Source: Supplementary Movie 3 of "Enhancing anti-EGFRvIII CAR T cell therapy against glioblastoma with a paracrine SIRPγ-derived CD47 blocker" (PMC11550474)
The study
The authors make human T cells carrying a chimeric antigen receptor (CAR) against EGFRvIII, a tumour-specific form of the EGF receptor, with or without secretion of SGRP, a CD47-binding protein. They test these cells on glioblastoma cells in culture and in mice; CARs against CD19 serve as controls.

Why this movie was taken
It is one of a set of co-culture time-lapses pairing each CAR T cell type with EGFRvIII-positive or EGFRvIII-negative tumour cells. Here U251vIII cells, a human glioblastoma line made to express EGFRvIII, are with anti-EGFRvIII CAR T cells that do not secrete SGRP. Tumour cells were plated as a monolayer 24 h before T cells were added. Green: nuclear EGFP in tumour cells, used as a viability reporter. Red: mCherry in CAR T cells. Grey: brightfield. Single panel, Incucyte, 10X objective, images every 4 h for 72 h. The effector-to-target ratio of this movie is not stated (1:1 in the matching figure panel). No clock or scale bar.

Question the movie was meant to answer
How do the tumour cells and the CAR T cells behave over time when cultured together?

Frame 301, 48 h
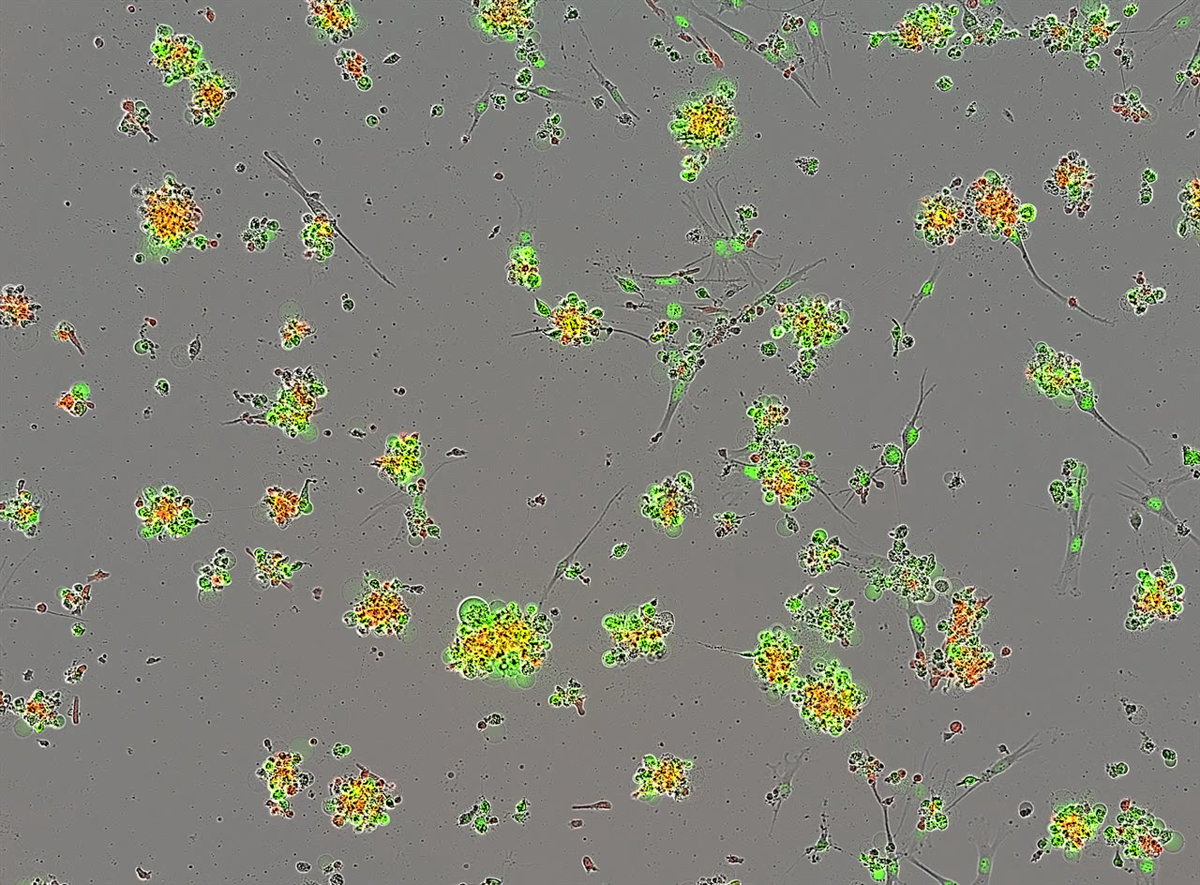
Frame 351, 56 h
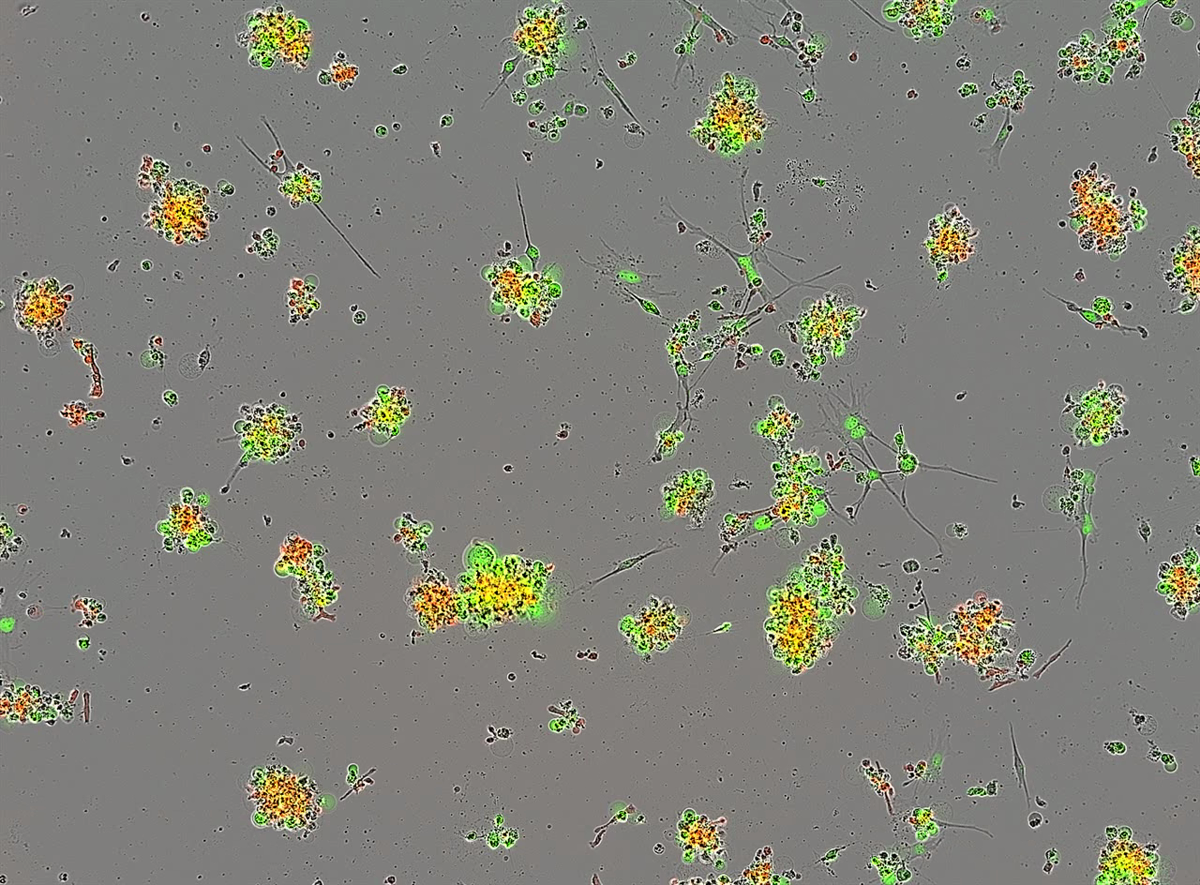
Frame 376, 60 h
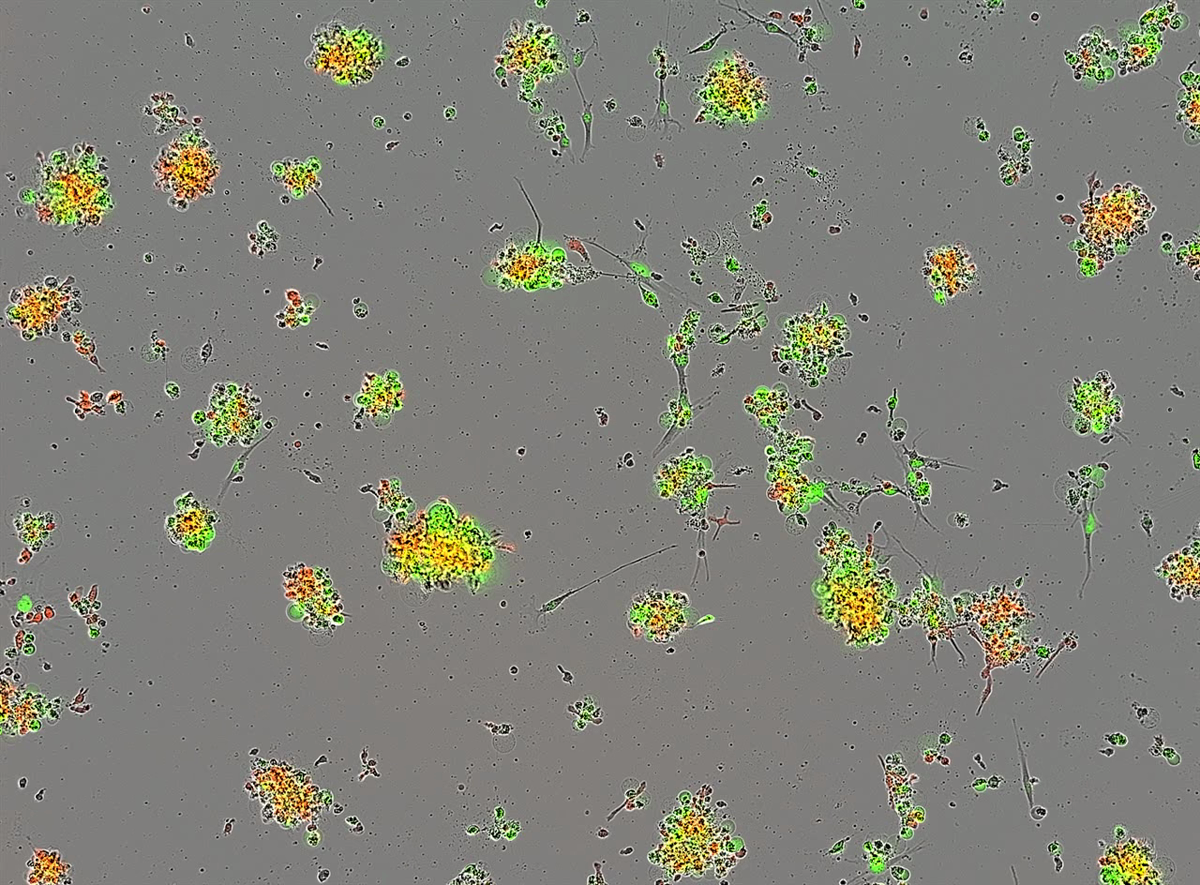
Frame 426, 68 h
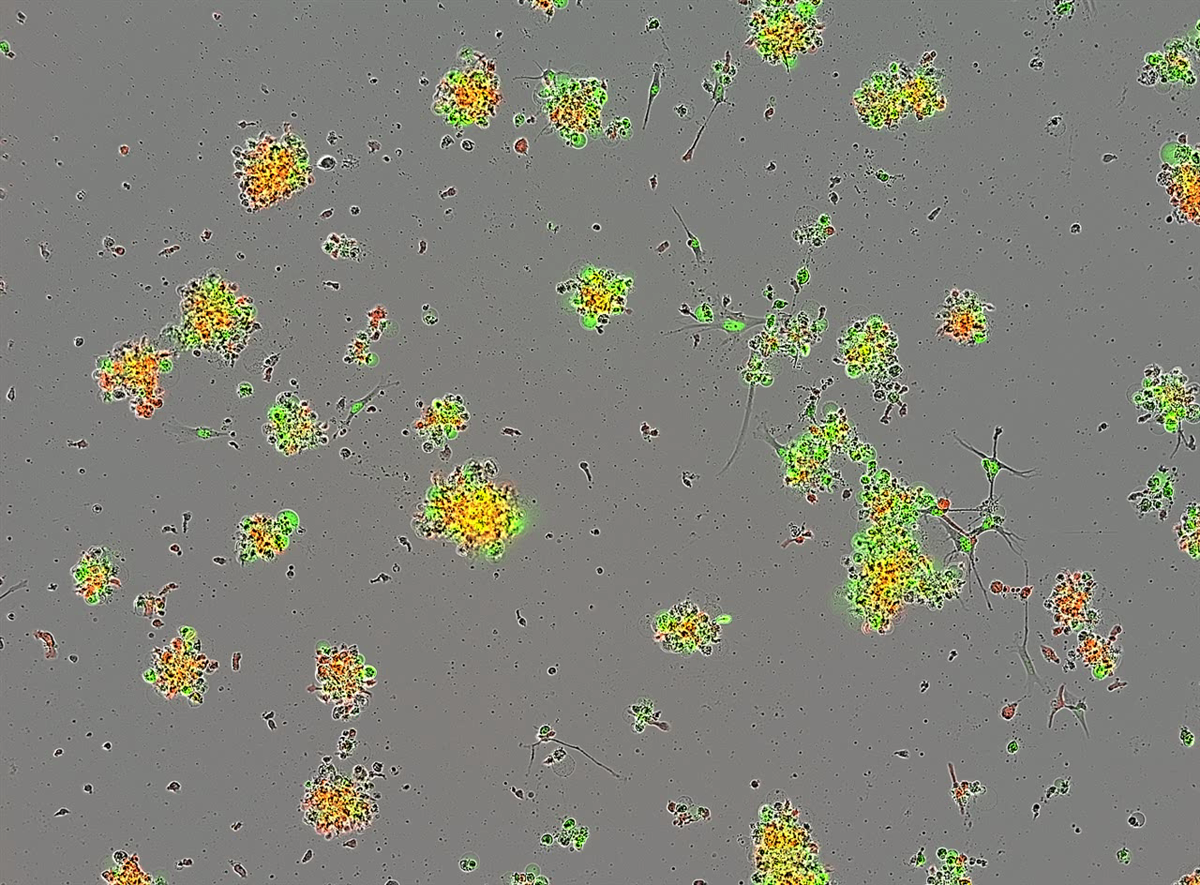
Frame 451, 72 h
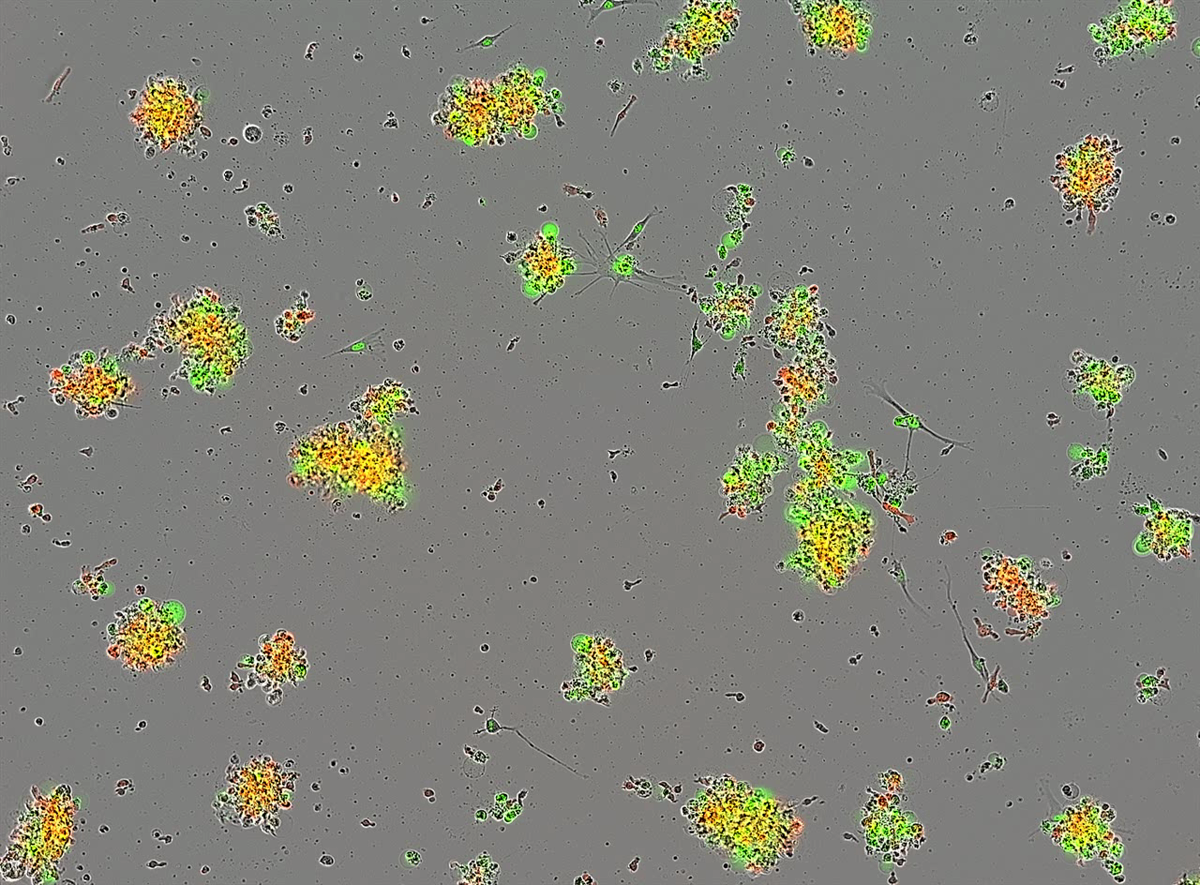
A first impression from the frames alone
Spread tumour cells emerge from a T cell-rich aggregate on opposite sides. Seen: a spindle cell with nuclear EGFP extends from an aggregate by about 64 h and lies free by 68 h; a second, already spread along the lower edge at 60 h, moves off on the other side and remains flat at 72 h. Inference: some tumour cells in or under aggregates stay viable, so these masses may shelter survivors as well as hold corpses. The 4 h interval leaves open that the cells were only beside or beneath them.

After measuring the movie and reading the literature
Two live tumour cells leave one mixed clump
Late in a CAR T cell attack, two flat, apparently living glioblastoma cells crawl away from one clump of tumour and T cells, an event not clearly seen at eight other clumps followed in the same film.

The tests that would decide survival and shelter (death dye, depth, fast imaging, replating, antigen stain) cannot be run on this movie. What can be counted is exit, and it is rare: 2 cells at 1 of 9 aggregates followed on cleared ground, with no clear exit at the other eight, one ambiguous case near the field edge and one in which tumour processes retract towards a clump.

By late time points most U251vIII cells have rounded up and been gathered with CAR T cells into moving clumps. Images are held, not blended, and the field jumps 72 px at 68 h, so I registered the frames. At 56 h a green body with a process is joined to the focal clump; at 60 h it is a spindle along the lower edge; at 72 h what is probably the same cell lies alone, flat and fan-shaped. Its origin is not clean: one frame earlier a lower clump was as close (36 against 43 px). The second cell is absent at 60 h, touches the clump at 64 h and is free at 68 h, with no other free spread cell nearby beforehand except the first. Between 64 and 68 h the two crawl apart while the clump moves about 16 px. At 72 h the second is not visible, where another clump has moved in; whether it is covered, detached or dead is unknown.

The clump is not T cell-rich. Its red fraction is about median at 52-56 h and among the lowest later. I therefore favour adherent cells held beneath or at the rim and not yet killed. Antigen-negative cells, 0.7% of the line, or repair after sublethal hits (known elsewhere) could explain survival equally well. Protection by the clump is untested, and the eight clumps without exit give it no support.

Movie 4 shows spread cells at clumps but no clean exit; Movies 1 and 7 form no comparable clumps. The paper plots only total green signal (Fig. 2a,c; Methods), and Supplementary Fig. 2 and the supplementary passages read do not mention this.

Nearest known work: glioblastoma cells that survive NK-92 attack and regrow. Cells leaving transient cell-in-cell structures are known, but glioblastomas did not form these. What remains new is small: a view of two glioma cells leaving one CAR T clump. It warns that green in a clump need not all be dead, in this one clump at least.

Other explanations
1. Came from elsewhere: Cell A from the lower neighbouring aggregate (36 against 43 px at 52 h), or fast passers-by (about 77 px in 4 h; another spindle appears in cleared ground at 64 h). Against: joined process at 56 h and 64 h, bare surround. 0.2 for at least one cell.
2. Protected niche: for, exit after hours of contact; against, 0 clear exits at 8 other aggregates, lower than median T cell signal, Cell B not seen at 72 h. Untested. 0.07.
3. Antigen-negative or antigen-low survivors: U251vIII is 99.3% EGFRvIII-positive; 0.7% of about 400 nuclei is roughly 3 per field. Concerns why they survive, not the exit; untested. 0.3.
4. Repair after sublethal hits, or simply not yet attacked: untested. 0.5 together.
5. Stage shift or frame blending: jump is real and corrected; frames are held. 0.03.
6. Red-negative T cells: against, spindle size, large green nucleus, fan-shaped front. 0.03.

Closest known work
Nearest: PMC11720543 (opened): a minority of glioblastoma cells always survives NK-92 attack and reseeds the culture by 300-500 h. Same: rare adherent glioma survivors after lymphocyte attack. Different: NK cells, patient lines; the passages read do not describe exit from aggregates. Left as new: only the sight of 2 cells leaving 1 CAR T-tumour aggregate.
PMC9489212 (opened): transient tumour cell-in-cell structures under T cell attack, with cells constantly forming and leaving them. Different structure, and glioblastomas did not form it.
PMC11956947 (opened): residual melanoma cells survive for weeks, single or in small clusters, at low CTL density. 
PMC8410835 (opened): most single CTL contacts are followed by target survival; sublethal damage is repaired at low CTL density. 
PMC12312570 (abstract only): activated T cells form multicellular aggregates.

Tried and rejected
Raw coordinates (72 px field jump; registration used instead). 'T cell-rich' (rejected by red fraction). Automatic count of isolated spread nuclei, 400 to 3 in Movie 3 and 355 to 3 in Movie 4: it missed Cell A at 64 and 68 h and took in a bright debris-like object, so it is not used to count survivors or exits. Repeat search at 8 other cleared-ground aggregates: 0 clear exits, 1 ambiguous, 1 opposite. Cell-in-cell structure: set aside because glioblastomas did not form it in a check, not tested here. 'Refuge': not shown.

